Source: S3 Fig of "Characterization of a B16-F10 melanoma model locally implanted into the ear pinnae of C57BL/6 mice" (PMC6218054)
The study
The authors implant B16-F10 mouse melanoma cells, held in a small fibrin clot, into the ear of female C57BL/6J mice after removing a square of ear cartilage. They describe the resulting tumors: growth, blood and lymphatic vessels, proliferation, immune cells and spread to other organs.

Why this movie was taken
The tumor lies at the surface of the ear, and the authors wanted to test staining and imaging it in vivo. One field of an implanted B16-F10 tumor is shown, with blood vessels in red and nuclei in blue. The text links this movie to imaging with a fluorescent stereo-microscope. The dyes or antibodies, the day after implantation and any treatment are not given in the main text. The nuclear stain is not said to be specific to tumor cells. Single panel; the printed clock runs from 0 to 2729.681 s (about 45.5 min). Scale bar 100 µm.

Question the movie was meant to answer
Can blood vessels and nuclei be stained and followed over time in an ear tumor in vivo, and what can be seen of them?

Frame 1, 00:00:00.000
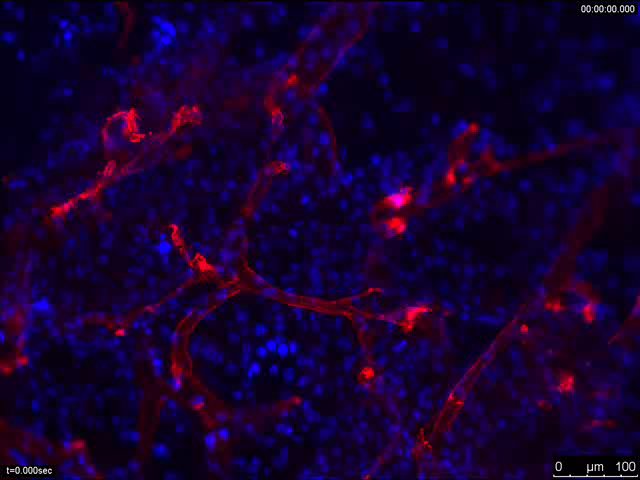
This is living tumor tissue: B16-F10 melanoma growing in a mouse ear, supplied by host vessels that it has presumably recruited or engulfed. Endothelial cells form the tubes that deliver oxygen and remove waste. In many tumors, VEGF from hypoxic cells drives sprouting faster than vessels can mature, leaving them irregular and leaky. The recording tests whether vessels and nuclei stay stained and traceable for about 45 minutes, and so whether vessel shape, leakage or cell movement can be followed.

At the start, the vessels form an uneven network, with a central branch point, wide and narrow segments (roughly 10–45 µm between walls) and several short side branches. Stain follows paired edges along some tubes, with a dimmer centre, which suggests labelled vessel walls rather than filled plasma. Several branches end in intensely stained, ragged tips. These could be endothelial sprouts, stalled or damaged segments that trap stain, perivascular cells that took it up, or vessels turning out of the focal plane.

Nuclei crowd the spaces between vessels; most are probably melanoma cells, with stromal and immune cells among them. A few clusters stain more strongly, perhaps because they lie shallower, took up more dye or have compromised membranes. One frame cannot show perfusion, sprouting or migration.

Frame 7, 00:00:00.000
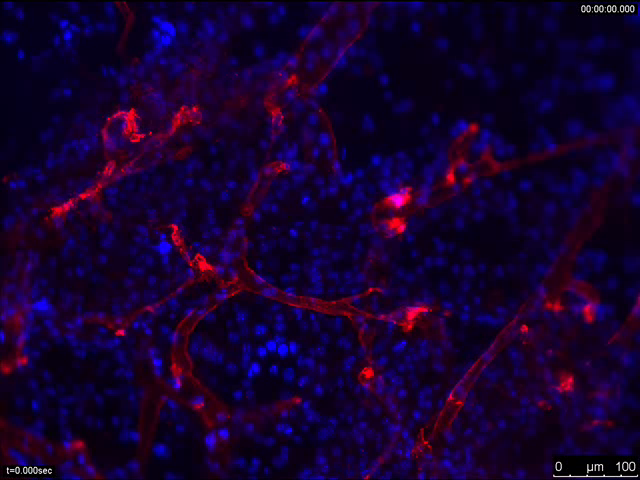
The tumor shows no biological change here. The clock still reads zero, so these frames repeat one time point, and the slightly crisper picture reflects video encoding rather than vessels taking up stain. Every branch, ragged tip and nuclear cluster keeps its place, which says nothing yet about whether the tissue is stable.

The clearer view does strengthen the earlier reading that the stain marks vessel walls. The wide vessel at the top and the long oblique one each show two thin stained edges around a dimmer interior, as expected if the dye or antibody binds endothelium or its basement membrane. A plasma tracer filling the lumen should usually look brightest along the midline. Nuclei seen between those edges could be endothelial cells, cells in the lumen, or tumor cells above or below, because widefield imaging stacks depths together. Wall stain alone cannot show whether blood is flowing.

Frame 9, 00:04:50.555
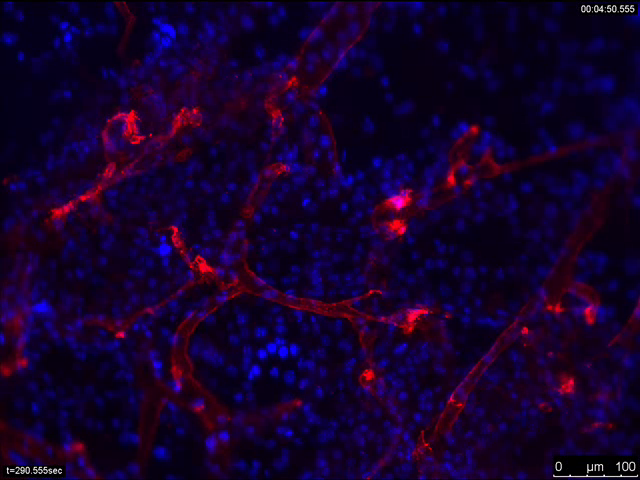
The tumor's vessels and the cells around them hold their arrangement over these first five minutes. The central branch point, the forked side branch and the ragged, stained ends all persist, and the shift of a few µm, greatest toward the lower right, is more likely tissue drift or slight refocusing than growth. That is expected: endothelial sprouts in other systems advance only micrometres to tens of micrometres per hour, so a stable tip here does not rule out sprouting.

The stain stays on the vessel edges without a spreading halo, which fits a bound wall label. It does not show that the vessels are leak-proof, since bound label does not report plasma escape. One rounded end below the central vessel now shows a clearer ring, probably a vessel turning through the focal plane, though a stained perivascular cell remains possible.

The strongly stained nuclear cluster keeps its pattern, so those cells are not migrating quickly; fast-crawling leukocytes could have covered tens of µm.

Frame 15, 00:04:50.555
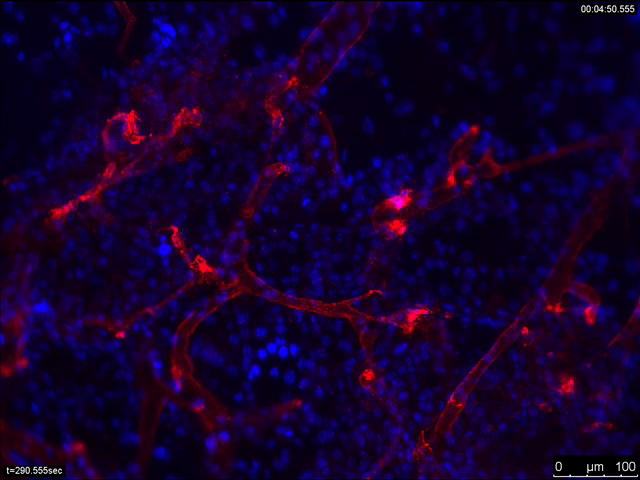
The tumor has no time to change here: the clock stays at 290.555 s, so these frames repeat one time point and add nothing about flow, sprouting or cell movement. The slight sharpening of wall edges is video encoding, not added label.

The held view does show one feature of the vessel architecture. Where the long, thin vessel meets its short, blunt side branch, the stained walls appear to enclose a gap of roughly 15–20 µm, with a nucleus at its edge. Small loops like this can form when neighbouring sprouts fuse, or when a tissue pillar splits a vessel (intussusception), and both occur in other growing tumors. Two branches crossing at different depths would look similar in this projection. A real loop should keep its connections as focus shifts, while a crossing might separate, so later time points may help distinguish them.

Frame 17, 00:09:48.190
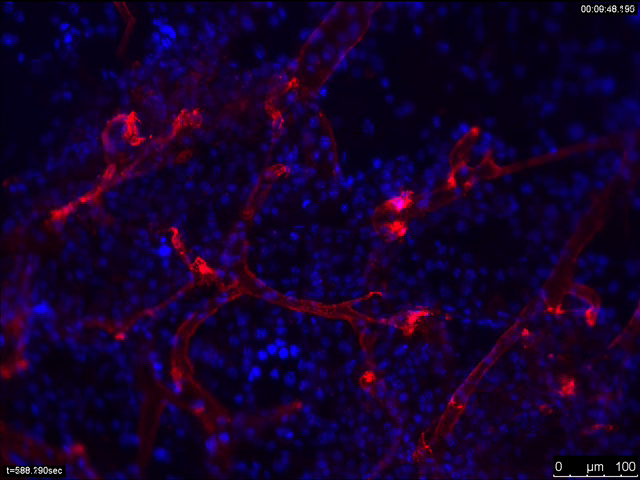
The tumor's vascular network and surrounding cells hold steady for a second five-minute interval. Branch points and ragged ends keep their positions apart from a drift of about 2 µm that vessels and nuclei share, so the tissue or stage is probably moving rather than individual cells.

The intensely stained ends neither clear nor visibly grow. Label simply suspended in flowing plasma would probably have mixed or washed away by now, so this stain is more likely bound to the wall, taken up by cells or trapped in stalled segments. No new wall segments light up either, suggesting that labelling was largely complete before recording began.

The bright nuclear cluster keeps its spacing, as expected for packed tumor cells or dying cells, though resting immune cells would also stay put. The small loop keeps its connections, but focus has barely changed, so a true loop and a crossing remain equally possible.

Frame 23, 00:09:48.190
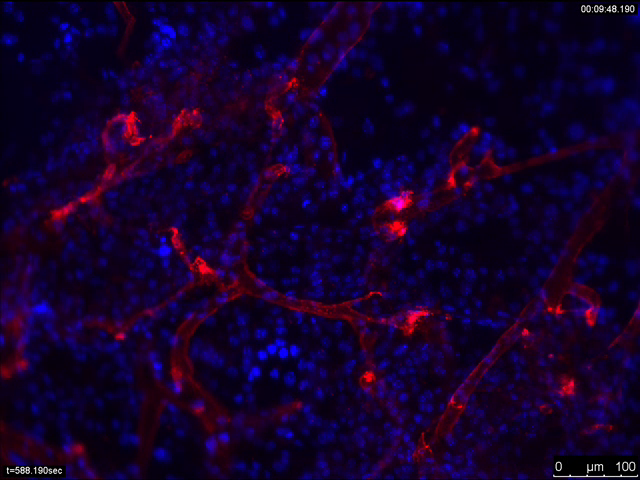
The tumor cannot be seen doing anything new here: the clock stays at 588.190 s, so this is the same time point shown again, with slightly crisper wall edges from video encoding. The clock has so far advanced in steps of roughly five minutes, which limits what the vessels can reveal. Red cells in perfused tumor vessels typically move tens to hundreds of µm per second, so flow would be missed between steps, whereas slow sprouting or cell crawling could add up enough to show.

The held view does resolve a small ring of stain, roughly 10–15 µm across, on the vessel arm that rises from the central junction. Endothelium could form such a ring where a side branch leaves along the viewing axis and its wall is seen end-on. A stained pericyte or other perivascular cell wrapped around the tube is also possible. If the first reading is right, some apparently blunt ends may likewise continue out of focus rather than being true dead ends.

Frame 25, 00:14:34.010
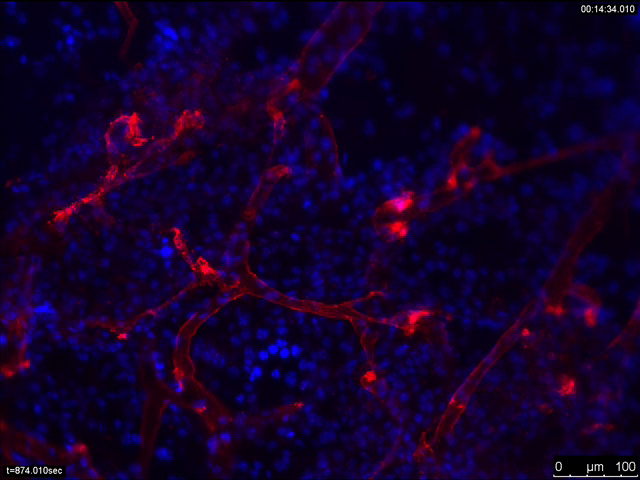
The tumor's vessels keep their layout through this third interval, but the tissue has probably tilted or shifted in depth: vessels and nuclei on the left sharpen together while those on the right blur. Breathing, settling of the ear or refocusing could do this, so the apparent brightening on the left is not new labelling.

The sharper view shows that stain on the left-hand vessels is partly granular, with micrometre-scale dots along the walls and clustered at the ragged ends. Endothelial or perivascular cells may have taken bound label into endosomes; clumped label, or platelets and debris stuck to the wall, would look similar. The dots were probably there before but out of focus, so uptake during this interval is not shown.

Both sides of the small loop on the right blur together and still appear joined, which slightly favours a true loop over vessels crossing at different depths. The bright nuclear cluster keeps its pattern, so its cells still show no migration.

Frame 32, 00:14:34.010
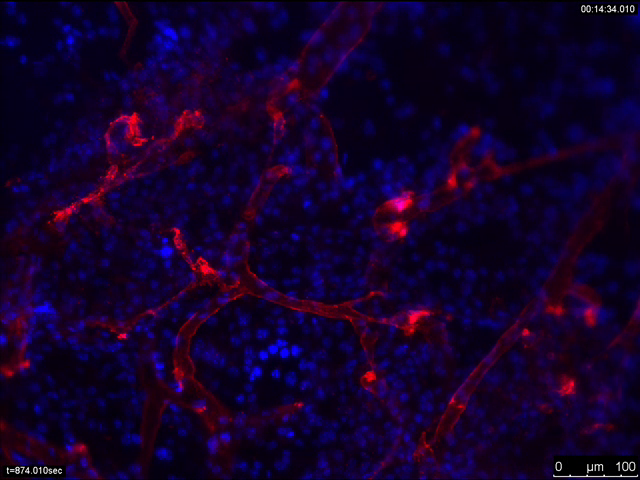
The tumor has no time to change here: the clock stays at 874.010 s, so the vessels and nuclei are shown again at one time point, and the slight sharpening comes from video encoding.

The held view does show where the two stains meet. At the intensely stained end of the vessel that carries the small loop, nuclear and vessel stain overlap in one patch roughly 20 µm across, while an adjoining patch has mostly vessel stain. A perivascular macrophage that has taken up label, or a dying endothelial cell whose leaky membranes admit both dyes, could produce this. A brightly stained nucleus simply lying above or below the vessel would look the same in widefield. The overlap therefore makes a cellular source for some of these bright ends plausible, but does not identify the cell. If such a cell is motile, the patch should shift relative to the vessel at later time points.

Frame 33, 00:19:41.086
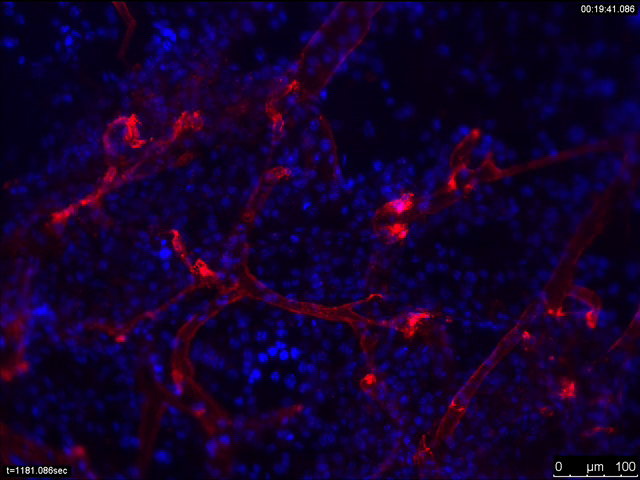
The tumor's vessels still show no growth or regression after nearly 20 minutes. The focal plane has moved the other way, so walls on the right sharpen while those at the lower left blur, and the few-µm shift is shared by vessels and nuclei. The curved tube joining a bright end to the long oblique vessel, seen at 9:48 and blurred at 14:34, is sharp again. At least some bright spots are therefore ends of short side branches, and this one was refocused rather than newly formed. The small loop also stays joined through this refocusing, modestly favouring a real connection.

The nuclear stain, by contrast, is slowly redistributing between cells that stay in place. Where nuclear and vessel stain overlap, the bright nuclear patch has dimmed by about 15–20% relative to other nuclei since the start, while the nucleus just beyond it has brightened by a similar amount. A faint nucleus alone in the nearby cell-poor area has gained about a quarter. Bleaching alone would not brighten neighbours, so dye probably leaves heavily stained, perhaps dying, cells and enters others; small depth changes could contribute. The overlap patch does not move along the vessel, so a crawling macrophage is not seen.

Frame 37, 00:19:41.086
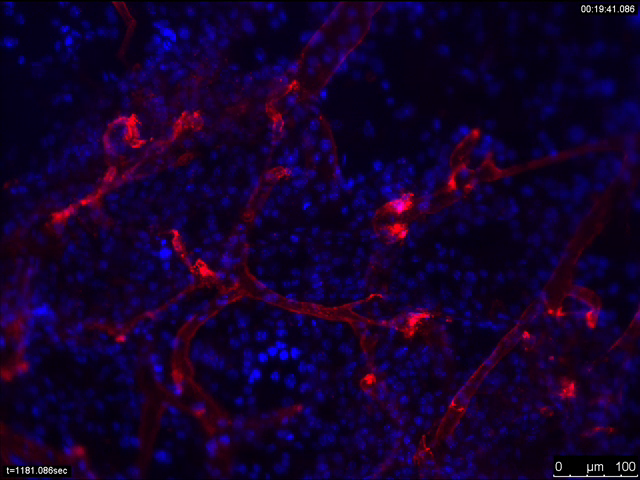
The tumor has no time to change here: the clock stays at 1181.086 s, so its vessels and nuclei are shown again at one time point, with only slight sharpening from video encoding.

The held view does show more of the granular label on the forked side branch near the central junction. At its base, the vessel stain breaks into micrometre-scale clumps with small dark gaps between them. Vesicles in a perivascular phagocyte or in damaged endothelium could produce this, but so could clumped label stuck to the wall. Near the tip of the same branch lies a strongly stained nuclear body about 14 µm across, with smaller bodies of roughly 7–10 µm pressed against two opposite sides. A dying cell that is fragmenting could look like this, as could separate neighbouring cells, or a tumor nucleus flanked by small leukocytes. If it is a dying cell, later time points might show the pieces shrinking or separating.

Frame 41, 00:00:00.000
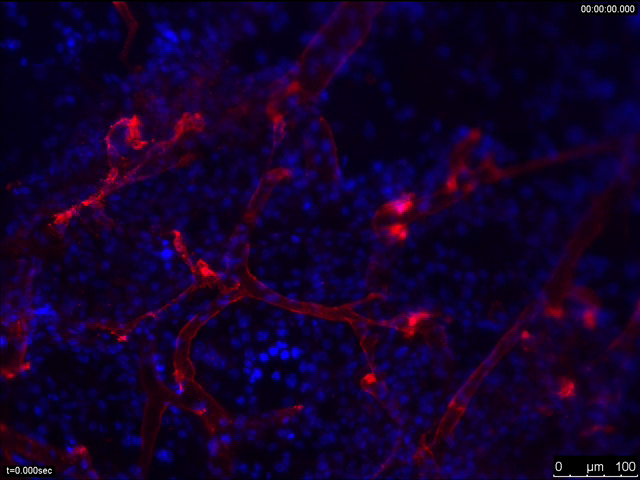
The tumor's vessels keep the layout they had at 19:41 although the clock is back at zero, so a second recording has begun rather than a replay of the first. The tissue sits within about 2–3 µm of its 19:41 position but roughly 7 µm from where it lay at the first zero. The nuclear stain also matches the later state: the overlap patch is still dim and its neighbour still bright. The gap is unknown but probably short. Across it, endothelial tubes, junctions and stained ends match, with no resolvable sprouting or regression, only a different plane in focus.

The granular label along the left-hand vessels and at the base of the forked branch lies in the same places as in the first recording, so it is a lasting feature of these walls or of cells on them. The strongly stained nuclear body near the forked branch keeps its two flanking bodies, with similar size and spacing. That gives no sign of active fragmentation, but a dead cell with stable fragments, or separate stationary cells, would still fit. The curved side branch by the long oblique vessel is blurred again, as expected from refocusing.

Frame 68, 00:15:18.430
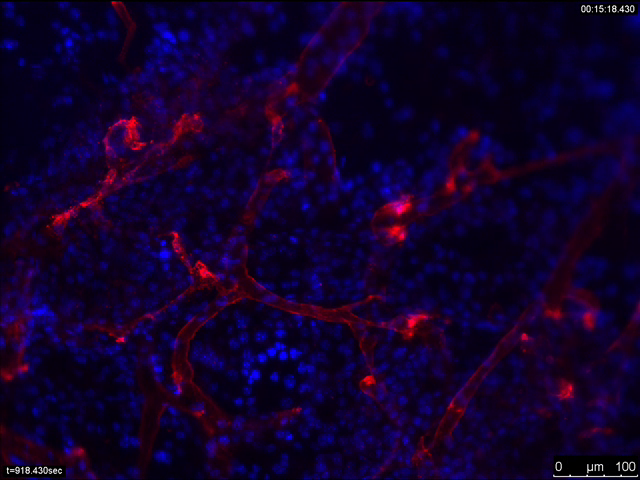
The tumor's vessels neither sprout nor regress visibly over these 15 minutes, with junctions, ragged ends and the small loop all retained; shifts of a few µm accompany a change of focus. Granules at the base of the forked branch were present at the start of this recording and merely sharpen with focus, so they give no sign of new uptake.

Several strongly stained nuclei in the cluster now look speckled. Mouse nuclei often show bright spots where DNA dyes bind AT-rich chromocenters, so this fits intact nuclei coming into focus; early chromatin breakdown is possible. The nuclear body near the fork keeps its flanking bodies, with no sign of further fragmentation.

The slow exchange of nuclear stain continues: several of the brightest cluster nuclei dim by a few percent relative to others, while the faint nucleus alone in the cell-poor area gains about a tenth. All keep their places, so dye moving between cells explains this better than cells moving.

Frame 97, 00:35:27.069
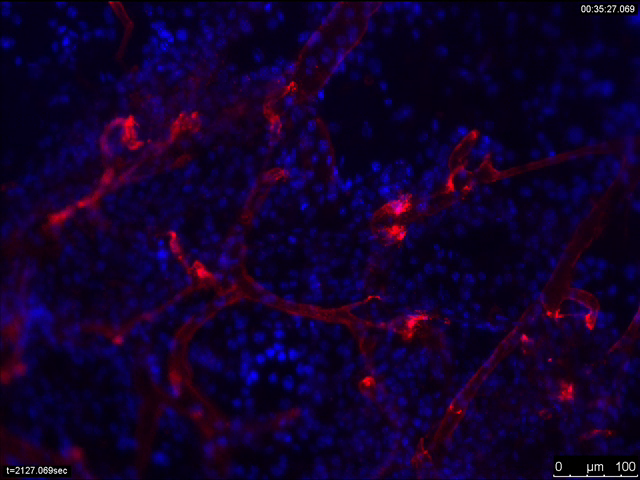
The tumor's vessels show no growth or retraction over these 20 minutes. The network is nearly unchanged until about 30:40, then vessels and nuclei on the left blur while those on the right sharpen, so a tilt or focus shift explains the difference. The smoothed granules on the left are therefore not evidence that label was cleared.

The new plane does reveal vessel structure. Endothelium of the blunt branch forms two walls meeting at a rounded, bright tip, and the adjoining small loop has sharp walls on all sides of its gap, with a nucleus inside. Vessels crossing at well-separated depths should not sharpen together, so a true loop is now more likely. The curved branch on the long oblique vessel reappears as a hollow tube, with a thin strand apparently linking its tip to its base.

One stained body beside that oblique vessel is changing shape. At similar focus in the first recording it was a compact patch of about 8 µm; now a short arm extends from it toward its far side, about 10 µm from its centre. A perivascular cell or damaged endothelium rearranging internalized label could do this, while a tilt exposing another wall is possible. The overlap patch and bright nuclear cluster stay in place, giving no sign of crawling cells.

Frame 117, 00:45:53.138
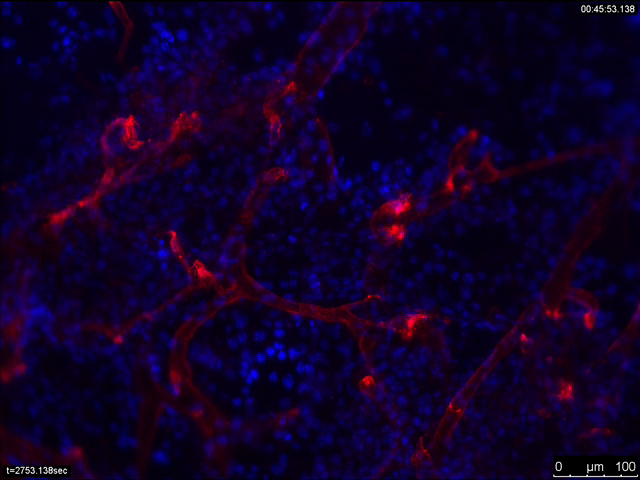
The tumor's vessels show no growth or retraction over these last ten minutes. Vessel label, nuclear stain and background dim together by roughly 8%, which suggests bleaching, illumination or video encoding rather than clearance from the walls. By 40:48 the focus has swung back, sharpening vessels on the left and blurring the loop and curved branch on the right. The granules at the base of the forked branch reappear in the same places, which supports refocusing rather than clearance at 35:27. The thin strand on the curved branch is now too blurred to judge.

In this plane, a curved wall joins the two bright patches on the vessel that carries the loop. Together they probably form one rounded vessel end, about 40 µm across, with wall-bound or trapped label, though associated perivascular cells remain possible.

Over about 46 minutes, label and nuclei stay traceable, without a spreading halo or resolvable cell crawling, although individual nuclei slowly gain or lose stain. Blood flow is never seen. I called the tissue living at the outset, but that rests on the in vivo setting; nothing here demonstrates activity.

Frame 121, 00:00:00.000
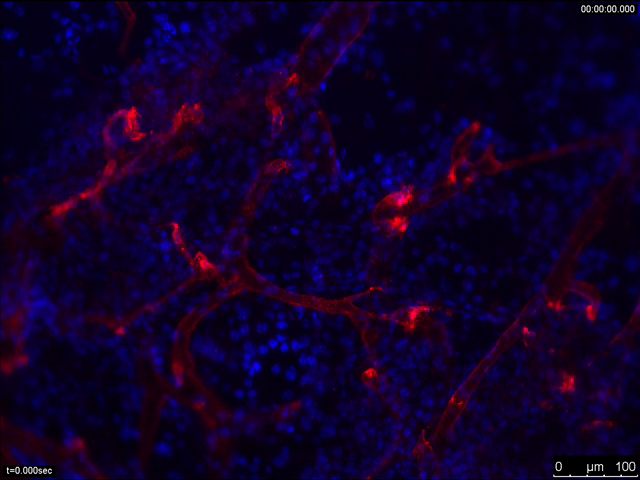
The tumor's vessels keep the same arrangement across another clock reset, with no sign of sprouting or regression. This is a third recording: vessels and nuclei sit where neither earlier start had them and both stains are dimmer. The changes in individual nuclei and stained bodies carry on from 45:53, which places it after the second run. The length of the gap is unknown, so no rate can be drawn across it. Vessels and nuclei shift together by about 10 µm, opposite to the earlier drift, as expected if the ear or stage was repositioned.

The strongly stained body beside the forked branch has lost brightness most clearly, about an eighth relative to other nuclei since 45:53, yet it and its flanking bodies stay in place. A dying cell losing DNA-bound dye could do this, as could dye exchange between cells.

Because focus is similar, the vessel ends compare well. The curved wall still joins the two bright patches, supporting a single rounded vessel end with a stationary associated cell or an overlying nucleus. Beside the long oblique vessel, the stained body is now smaller, with a clearer arm and a stained rim running down its near side to a dot, so its label has probably rearranged further.

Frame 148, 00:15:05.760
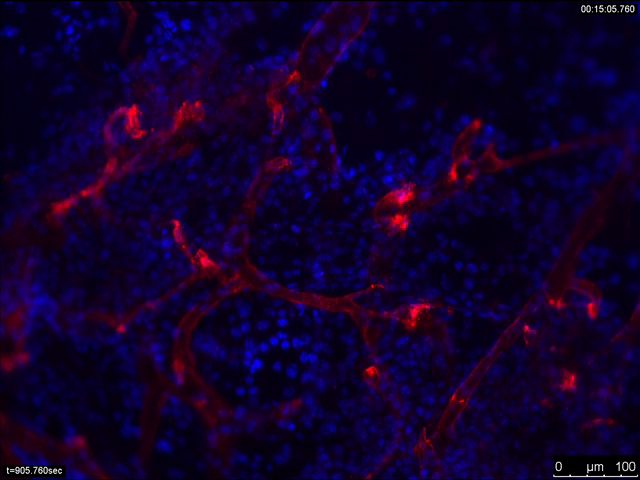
The tumor's vessels neither extend nor retract resolvably over these 15 minutes, and the strongly stained nuclei keep their positions, so no cell crawling is seen. Vessels and nuclei shift together by a few µm, with slight refocusing.

The slender side branch on the central vessel is a useful test of sprouting. Its endothelium tapers over roughly 40 µm to a bright, dotted tip without a clear lumen, unlike the hollow branches. It could be a young sprout, a regressing branch reduced to a thin strand, or a tube leaving focus. Endothelial sprouts elsewhere might advance only 1–5 µm in this time, comparable to the drift here, so slow growth remains possible. The dots sharpen with focus and do not show new uptake.

The stained body beside the long oblique vessel behaves differently from this stable tip: its arm stays distinct and a little stronger, and its rim remains continuous. Label there is probably held by a cell or damaged wall that is still rearranging, though a slow tilt could add to the effect.

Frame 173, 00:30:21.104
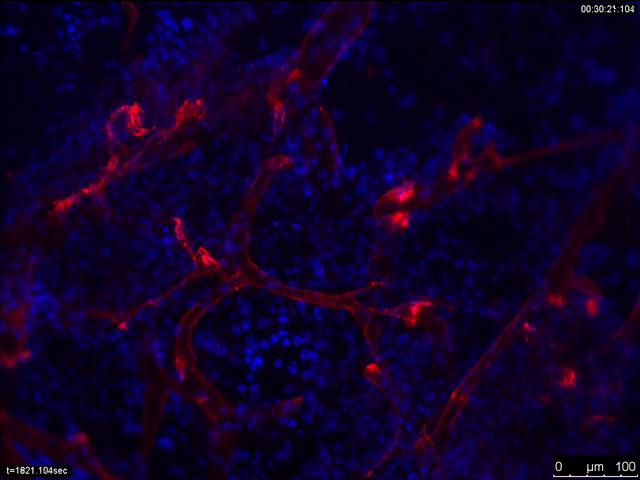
The tumor's vessels show no resolvable growth, retraction or new labelling over these 15 minutes. Most of the difference appears between 20:08 and 25:16, when vessels at the centre and left sharpen while the loop and curved branch on the right blur. A tilt or focus shift explains that, so the clearer granules at the forked branch are not new uptake.

The new plane does clarify the branch descending from the central vessel. Its walls converge like a funnel into a thin strand that reaches the rounded, bright end below, so that end probably belongs to the network rather than to a separate cell. Endothelium could taper this way where a lumen has collapsed in a regressing segment, in a narrow young sprout, or where a tube dips out of focus; its stability here cannot separate these.

The slender side branch keeps its length while its dotted tip softens, giving no sign of advance. The strongly stained nuclei keep their pattern, so cell crawling remains undetected.

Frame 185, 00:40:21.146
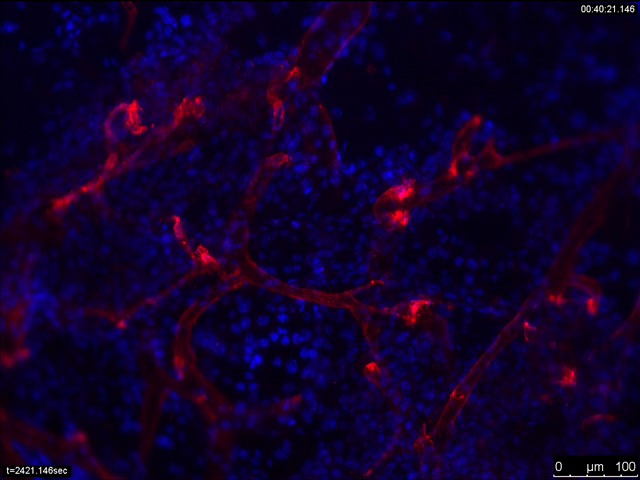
The tumor's vessels still show no resolvable extension, retraction or loss of label. Little differs until after 35:21. Then vessels and nuclei shift together by a few µm while granules soften on the left and the loop's walls sharpen on the right, so refocusing, not clearance, explains the difference. The loop's junctions stay joined, again favouring a real connection.

One persistent link bears on vessel remodelling. Endothelium of the wide upper vessel narrows into an elongated, hollow-looking segment, from which a faint strand roughly 30–40 µm long appears to run down to the arm of the central junction. It could be a collapsed segment or an empty basement-membrane sleeve left by regression, a narrow new connection, or a tube partly out of focus. Its stability over ten minutes fits all of these, and only a depth series or a flow tracer could show whether blood passes through.

The slender side branch gains no length, and the strongly stained nuclei keep their spacing, so neither sprouting nor crawling is detected.

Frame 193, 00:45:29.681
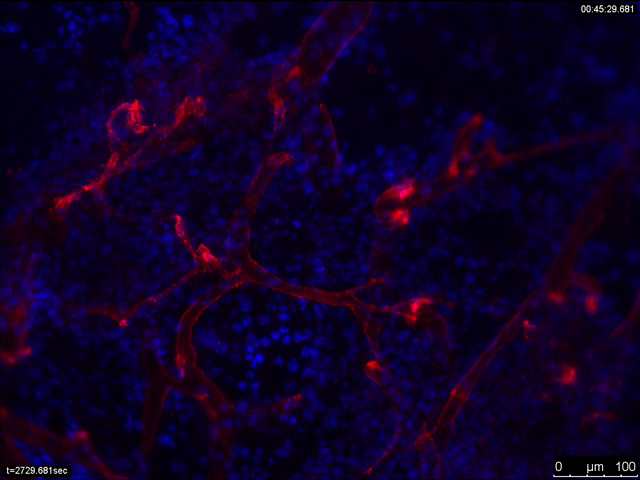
The tumor's vessels again show no resolvable sprouting or regression over these last five minutes. Walls on the left sharpen into dotted edges while the loop and curved branch on the right blur, so the focal plane has tilted or moved back. The beads along the left-hand vessels are therefore not new uptake. Vessel label, nuclear stain and background all dim together by roughly a tenth, so this is more likely defocus, bleaching or encoding than label leaving the walls.

The new plane adds to two earlier readings. Below the wide upper vessel, the tapered segment now runs more continuously into the thin strand toward the central junction's arm. This modestly supports a physical link, though not an open lumen. On the curved vessel descending from that junction, dots follow both walls, and one granular patch has nuclear stain at its lower end. A perivascular or adherent cell could explain it, as could an overlying nucleus.

The strongly stained nuclei keep their positions. Vessels and nuclei thus remain traceable for about 45 minutes, but flow, leakage and cell viability remain untested.

